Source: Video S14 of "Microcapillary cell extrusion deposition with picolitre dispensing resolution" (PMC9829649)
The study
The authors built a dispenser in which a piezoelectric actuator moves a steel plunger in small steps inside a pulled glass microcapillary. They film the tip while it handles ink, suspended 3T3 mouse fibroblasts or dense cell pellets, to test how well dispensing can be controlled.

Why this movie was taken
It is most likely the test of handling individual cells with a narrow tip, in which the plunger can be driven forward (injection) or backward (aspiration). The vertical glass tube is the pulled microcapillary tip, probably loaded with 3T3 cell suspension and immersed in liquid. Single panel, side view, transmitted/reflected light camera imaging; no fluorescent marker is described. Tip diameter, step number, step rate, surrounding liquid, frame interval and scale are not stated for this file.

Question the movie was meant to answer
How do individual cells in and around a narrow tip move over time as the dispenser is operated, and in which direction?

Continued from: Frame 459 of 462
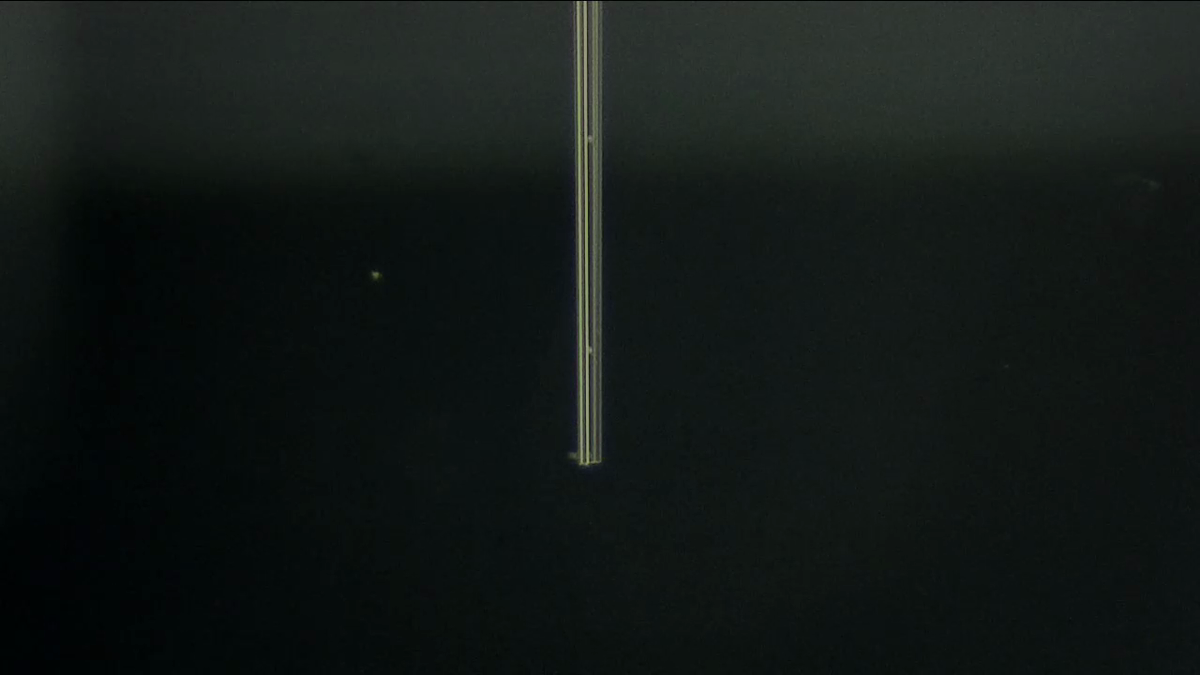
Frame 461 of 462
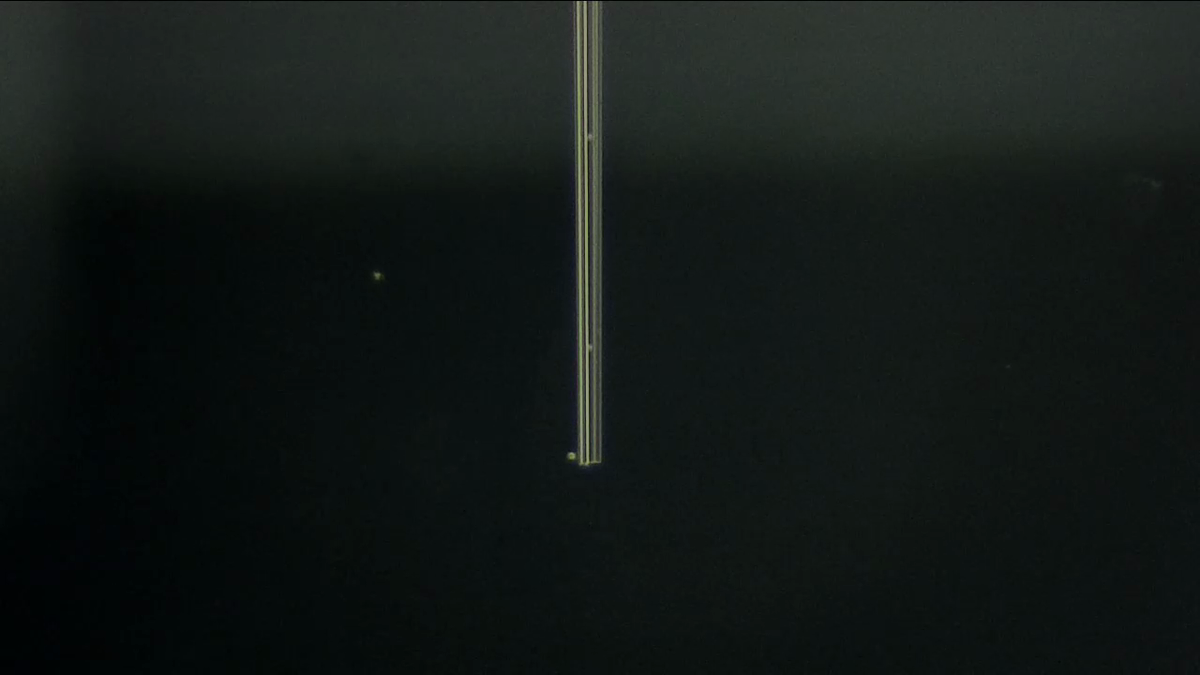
The expelled cell ends its rapid return and comes almost to rest outside the glass, on the upstream side of the tip just above the rim, shifting only very slightly farther out. It is compact, round and bright again, so its dim, stretched look was temporary, from motion blur or passing behind the glass, and there is no sign of lasting deformation; viability still cannot be judged. Liquid slows where a current meets the capillary, which could let the cell linger there, but this does not explain how it got upstream. Light adhesion or an unseen strand remains possible, and so short an interval cannot separate them.

The two retained cells continue a little farther up the bore, consistent with ongoing plunger withdrawal, though the plunger is unseen. The outside bodies keep their slow drift. The movie therefore closes with one cell expelled but still beside the tip, neither recaptured nor clearly carried away, and two cells held in the bore.

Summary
Suspended fibroblasts, probably 3T3 cells, lose their integrin grip, round up and cannot swim, so liquid flow moves them along the capillary bore. At frame 1 three cells sit inside the bore. They creep outward, nearly stop by about frame 40, then ride toward the mouth until about frame 107. Flow then draws them inward until about frame 176 and reverses. The leading cell projects from the rim by frame 224, is pulled back inside by 261, and retreats until about frame 301. Another outward drive puts it wholly beyond the glass by 369. The flow dies by about 390, and the two retained cells are then drawn inward while the expelled cell stays outside. That cell slides slowly downstream, darts up level with the rim, stalls, then leaps upstream to the opposite side of the tip by 460. Sustained reversals fit forward and backward plunger drive, though the plunger is unseen. Outside bodies keep drifting throughout, riding an independent bath current.

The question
The movie answers this partly. It clearly shows that cells in the bore move together, either way: outward to about frame 107, inward to 176, outward to 232, inward to 301, outward to 390, then inward to the end. Settling cannot explain the inward runs. A cell at the rim can be recovered (237 to 261), and one cell can be ejected while the next is held (369 to 461). Positioning is not instant: after each of the two strong outward runs that ended with all cells still coupled to the bore, flow relaxed into a steady inward pull with a time constant of about 16 to 17 frames, so the dispenser is probably compliant. Control outside the mouth is not shown: the expelled cell lingers beside the tip, then leaps upstream. Plunger commands and volume per step cannot be read, and neither cell identity nor viability is tested.

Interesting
1. The expelled cell makes two sudden moves, a dart outward and up (about frames 418 to 425) and a leap upstream across the tip (about 447 to 460). Both fall within the only two spells after ejection when the glass walls blur slightly. Flow around a vibrating tip could push it; in other systems a vibrating pillar drives steady circulation close around itself (PMC6316184). In a companion movie of what appears to be the same tip, a cell outside rose in 10 of 14 short intervals ending with strongly blurred walls but in only 1 of 19 with sharp walls. A sticky strand, such as DNA from a lysed cell, remains possible. Confidence is moderate for vibration and low for a tether. Tracer beads, logging of actuator commands, and DNase treatment would separate these.

2. The uppermost cell repeatedly covers about three-quarters of the middle cell's distance, and their spacing is nearly restored on reversal. The cells therefore probably stay in their own flow paths, with little adhesion or drift across the bore. I am confident of the pattern. The glass narrows visibly toward the tip, and a bore narrowing in proportion would explain roughly half the lag; position near the wall could supply the rest. Measuring the bore and imaging from two angles would tell.

3. The leading cell passes the opening without a measurable lasting change: its height along the bore axis is about the same inside (frames 106 and 300) as outside (400 to 461). It stands out more outside mainly because no glass crosses it. This gives no sign of strong squeezing, but the cell spans only a few image points, so small deformation would be missed. Higher magnification and a viability dye would test for damage.

